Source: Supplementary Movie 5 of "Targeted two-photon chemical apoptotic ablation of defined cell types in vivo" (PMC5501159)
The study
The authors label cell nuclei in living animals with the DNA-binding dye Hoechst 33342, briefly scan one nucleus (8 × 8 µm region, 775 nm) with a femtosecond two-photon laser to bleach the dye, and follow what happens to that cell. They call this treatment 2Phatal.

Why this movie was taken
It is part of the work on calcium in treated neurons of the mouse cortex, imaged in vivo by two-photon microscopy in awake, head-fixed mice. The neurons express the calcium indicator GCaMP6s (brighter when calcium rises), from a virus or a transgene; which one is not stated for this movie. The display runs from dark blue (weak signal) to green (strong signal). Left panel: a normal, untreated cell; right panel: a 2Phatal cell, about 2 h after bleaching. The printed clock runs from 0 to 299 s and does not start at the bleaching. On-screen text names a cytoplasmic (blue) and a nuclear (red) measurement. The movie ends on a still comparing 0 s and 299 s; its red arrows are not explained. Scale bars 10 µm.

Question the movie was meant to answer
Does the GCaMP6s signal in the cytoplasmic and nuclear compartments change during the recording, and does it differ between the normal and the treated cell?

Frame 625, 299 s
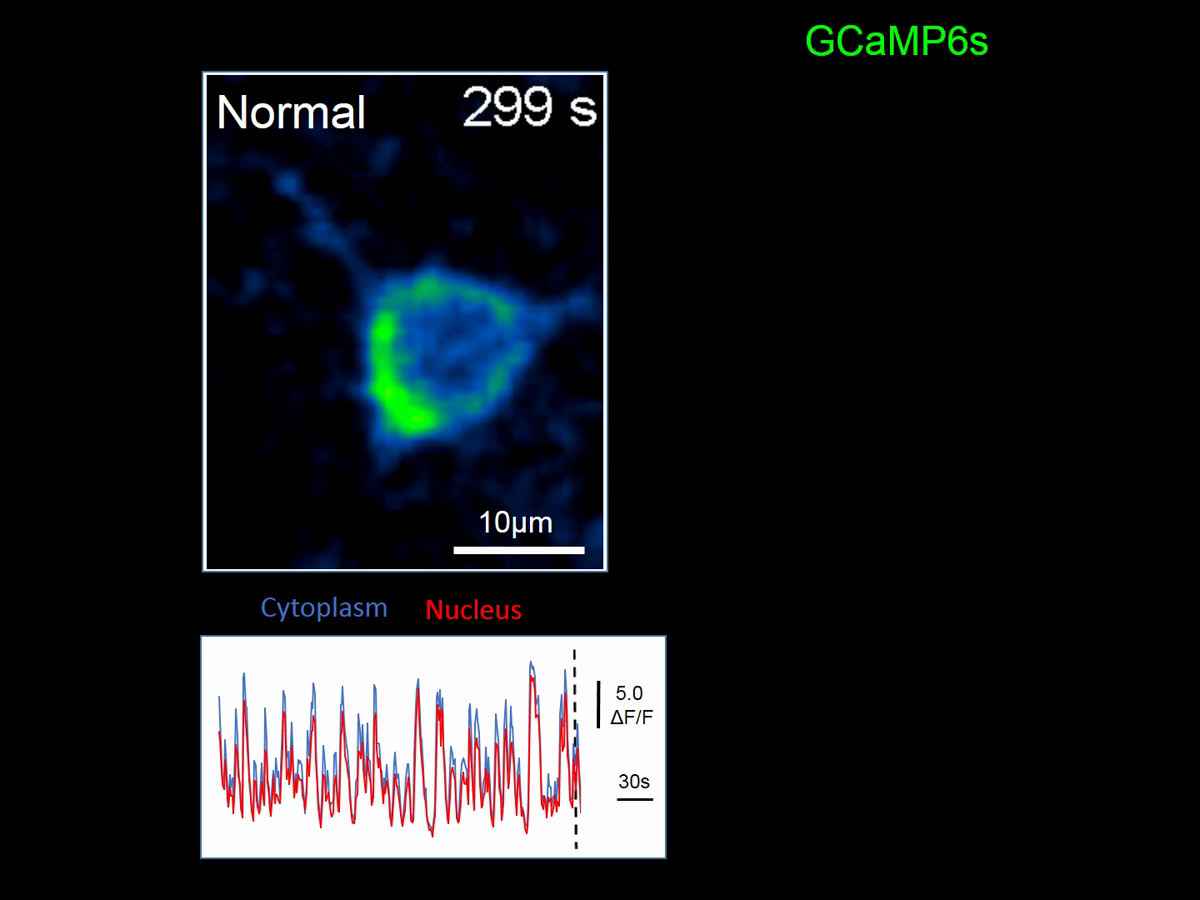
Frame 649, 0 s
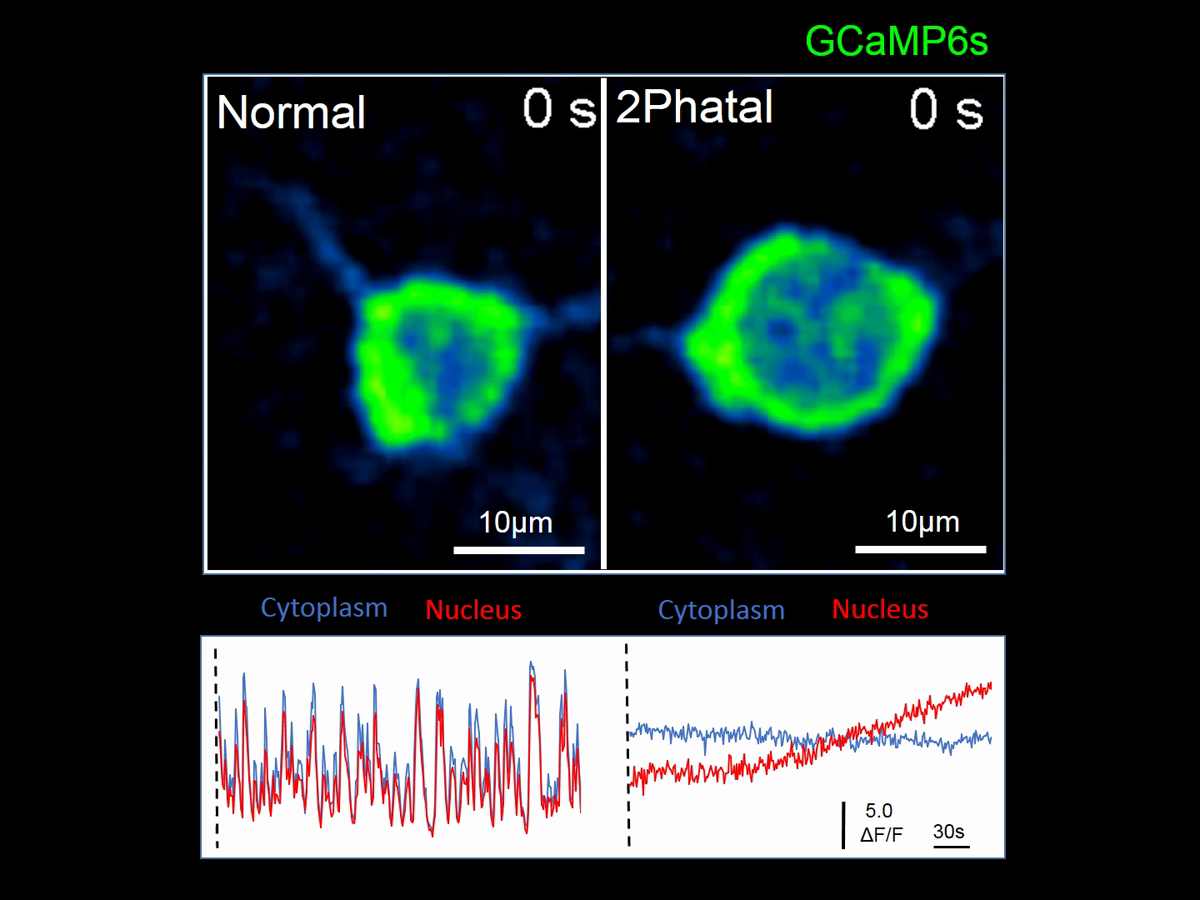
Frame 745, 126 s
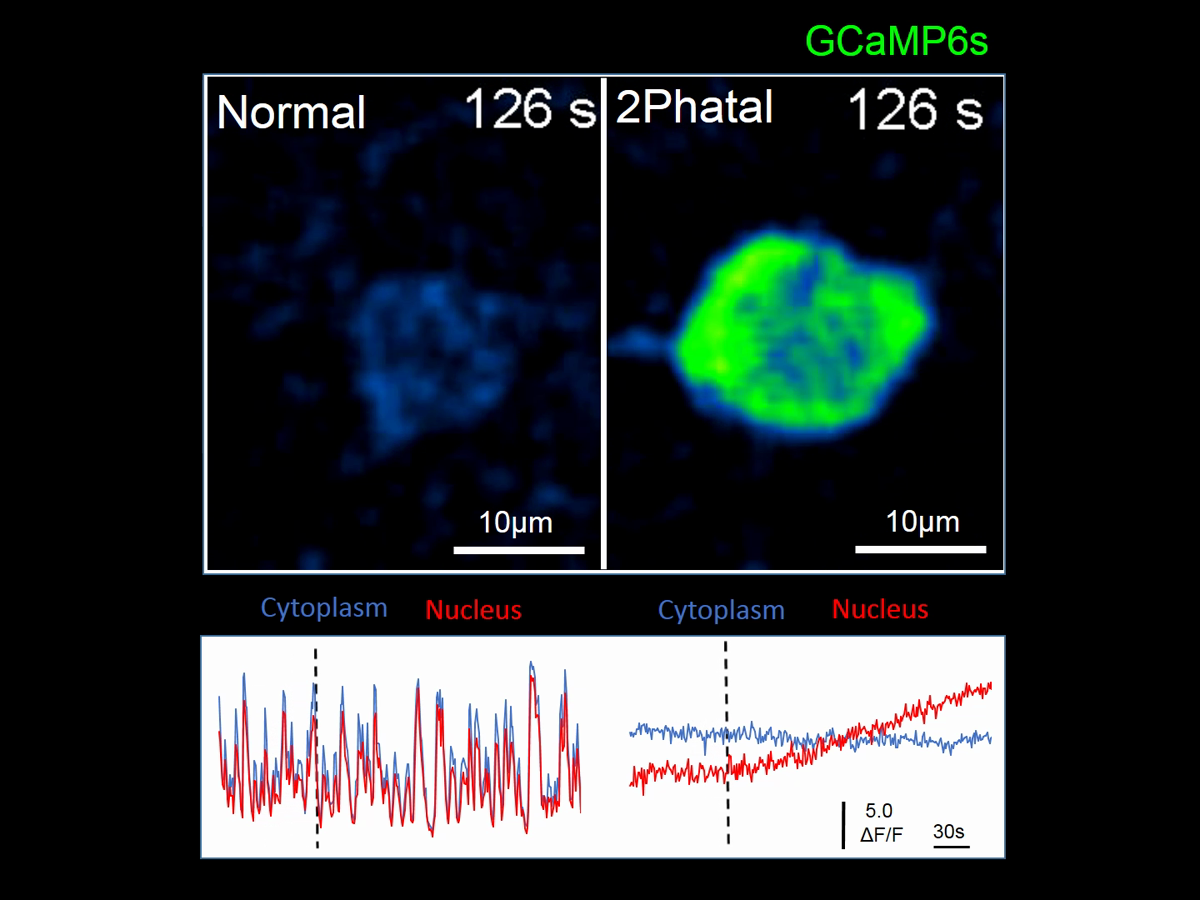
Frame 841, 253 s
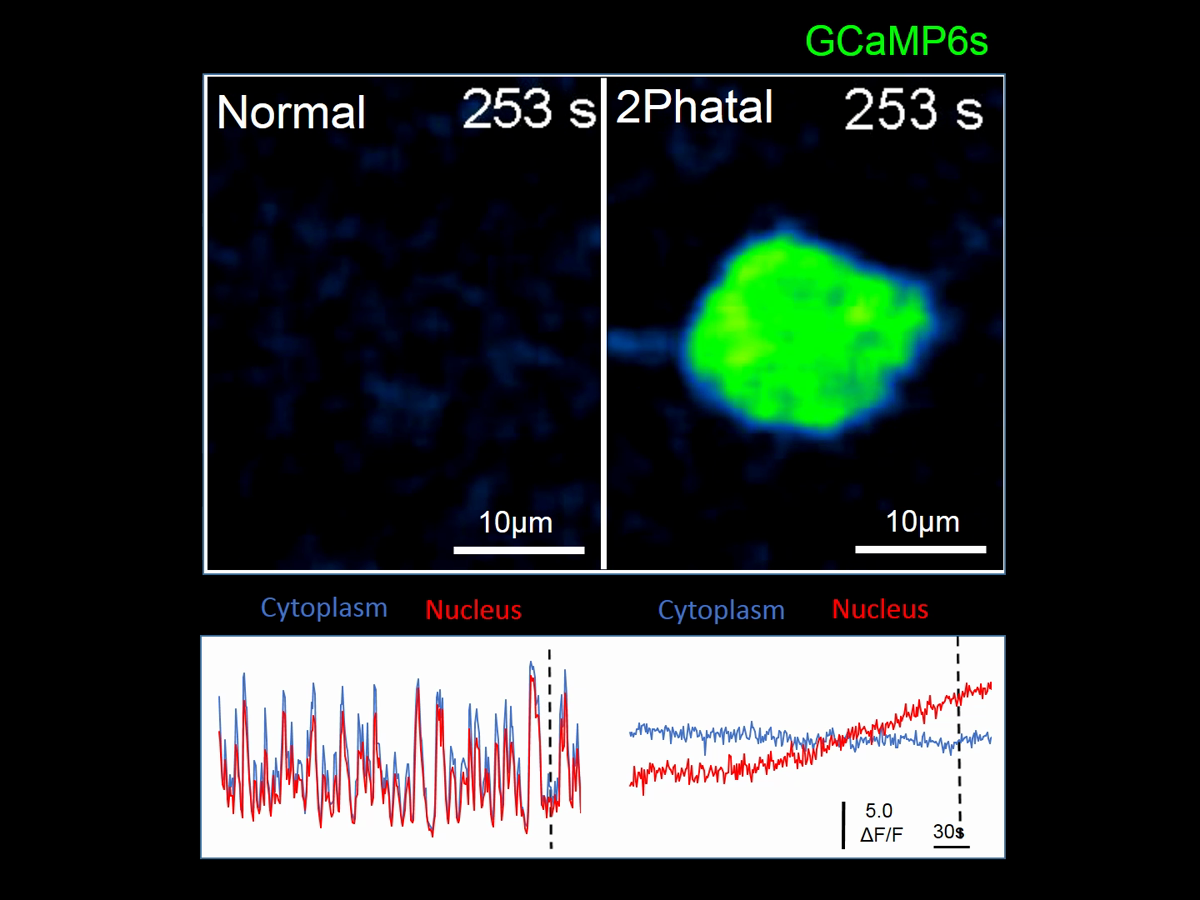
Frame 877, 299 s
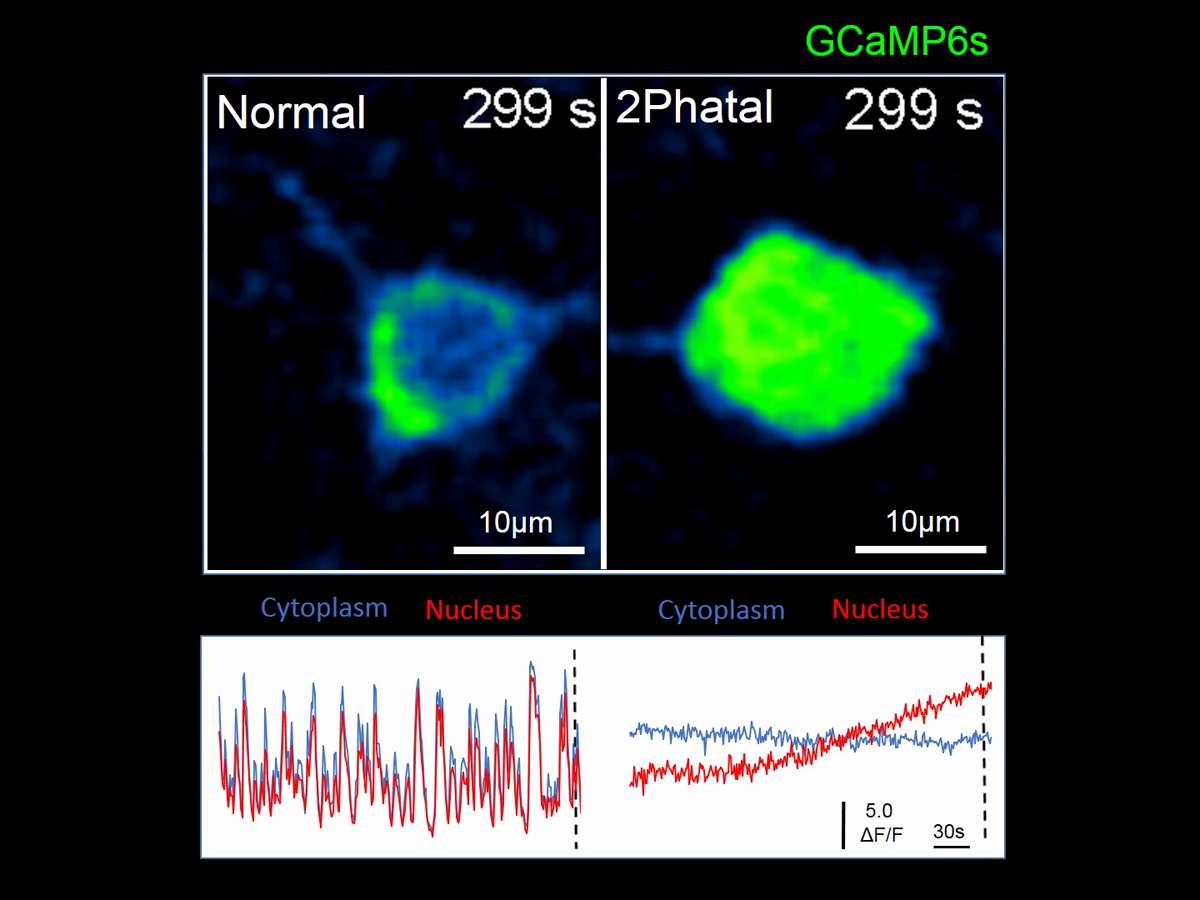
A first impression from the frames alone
After about 100 s of stable nuclear exclusion, the nucleus alone begins a slow, unreversed gain of GCaMP6s signal while the cytoplasm stays nearly flat. Seen: the dimmer nucleus keeps its border through the early minutes, then rises by about 9 ΔF/F (at about 0.05 ΔF/F per second). The shell-nucleus contrast is nearly gone by 248-253 s, with soma size, outline and a process preserved. Known: calcium normally equilibrates across the nuclear envelope in seconds, as it does in the normal cell here. Nuclear filling with GCaMP has been linked to injury and calpain in other work. Inference: the movie probably catches the minutes in which the nuclear barrier to the indicator fails, before any shape change. A nuclear calcium rise is not excluded.

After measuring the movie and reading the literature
A dying neuron's nucleus fills with calcium sensor
In one neuron filmed about two hours after it was triggered to die, the dimmer nucleus filled with calcium-sensor light over about three minutes while the cytoplasm stayed on average equally bright; the authors report this themselves and suggest that the nuclear envelope became leaky, which was not tested directly.

What decides the cause is missing: no inert protein, z-stack, pore label or inhibitor was imaged, and the transition is filmed in one treated cell (1 of 1), beside one normal cell that does not show it.

The observation holds. Two hours after treatment the neuron is a bright shell around a dimmer nucleus, and over five minutes the nucleus fills. In the pixels the nucleus rises from 110 to 190 units while the cytoplasmic ring averages 173 then 177. The authors' traces agree: the nucleus gains 8.4 ΔF/F, the cytoplasm loses about 1, and the nuclear slope steepens near 100 s. The pixels place the break nearer 84 s and prefer a smooth sigmoid, so onset is gradual.

The likely reading is that indicator protein leaks into the nucleus. Calcium crosses the neuronal nuclear envelope without measurable delay, which makes a calcium-only lag of minutes unlikely. The nucleus-to-cytoplasm ratio begins in the normal cell's usual range and ends at 1.08. All 115 normal frames lie below that, although single frames reach 0.99, so the ratio alone does not settle it.

Focus was the rival I could test further. Processes, outer edge and ring sectors do change, and the soma loses about 4% of its area during filling. But the processes change earlier than the nucleus (half-change 89 and 113 s against 173 s), and frame-to-frame fluctuations hardly track it. In a simple simulation, even a 5 µm shift does not fill the nucleus completely and costs a third of the area. Focus is therefore unlikely as the main cause, though a z-stack would be needed to exclude it. A boundary-position test was inconclusive.

One measurement sits badly with pure redistribution. The ring average does not dim, and the estimated soma total rises by 13-25%. Dendritic supply, extra calcium, optical overlap or display scaling could explain this; the movie cannot choose.

Movie 4 adds one treated cell already filled at two hours, and Fig. 5c one cell filled before its chromatin condenses. They support the end state and not the transition.

The source paper reports the result, plots it in Fig. 5d and gives the same explanation. The nearest later paper opened, PMC11232372, describes GCaMP-filled injured neurons reduced by calpain inhibition. What is left is detail from one cell: the plateau, apparently mostly cropped from the figure, the gradual onset and the unbalanced budget. The movie's plot cursor also does not keep pace with its clock.

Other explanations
1) Nuclear calcium rise on GCaMP already in the nucleus (about 12% as main cause; possible contributor). For: soma total rises; the normal nuclear region flashes with the cytoplasm, and its ratio is somewhat higher in the brightest frames (0.73) and reaches 0.92-0.99 in single frames, so a high ratio alone is not decisive. Against: calcium passes freely; flat mean cytoplasm; sustained ratio above 1. An inert marker would decide; not available.
2) Focal drift, tilt or rounding (about 6% as main cause). For: left process brightens (9.7 -> 16), upper-right one dims (10.2 -> 4.9), outer-edge gradient softens (8.5 -> 6.7), ring sectors change in opposite directions, area falls during filling; raw correlations with the nucleus are 0.46, -0.56 and -0.66. Against: detrended correlations are weak (0.15, -0.27, 0.07); the processes reach half-change at 89 and 113 s, the nucleus at 173 s. In an ellipsoid model a 5 µm shift costs 33% of area and lifts the nuclear core only from 85 to 145, and even 6 µm (48% loss) reaches only 156, against about 4% observed loss and full filling. Simple model; no z-stack.
3) Display scaling, bleaching or editing (about 2%). Against: paired normal cell keeps fluctuating, top of colour scale not clipped, printed trace agrees, no repeated frames.

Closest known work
Nearest: PMC5501159 (source, opened): same cell, effect and explanation. Left over: plateau, gradual onset and unbalanced signal budget, not discussed in the passages read.
PMC11232372 (opened, passages): GCaMP6s-filled injured neurons in neonatal slices, reduced by calpain inhibition; cites Bano 2010 and Suryavanshi 2024 for calpain-mediated nuclear permeability. Same end state, different injury; no single-cell filling kinetics in passages read.
PMC7184752 (opened, passages): review of envelope leakiness in apoptosis through pore cleavage and an early caspase-independent route.
PMC1950097 (opened, passages): calcium crosses the neuronal nuclear envelope without measurable delay.
PMC5206745 (search abstract only): calpain cleaves nucleoporins in dying motor neurons.
PMC3515537 could not be opened; Bano 2010 and Suryavanshi 2024 seen only as cited.

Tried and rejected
Entry point: sector midpoints differ by 34 s, but sectors that start brighter rise earlier, so no breach site is claimed. Permeability rate: apparent tenfold rise depends on assumed end level and LUT; not used. Onset-plus-exponential (SSE 2961) did not beat the sigmoid. Shell-nucleus boundary position: errors too large, inconclusive. Movie 4 residual filling: dark spots fluctuate without trend and display is saturated. First cursor detection failed and was redone. My earlier statement that the normal cell reaches only 0.70 was an average; single frames reach 0.99, and it is corrected here.

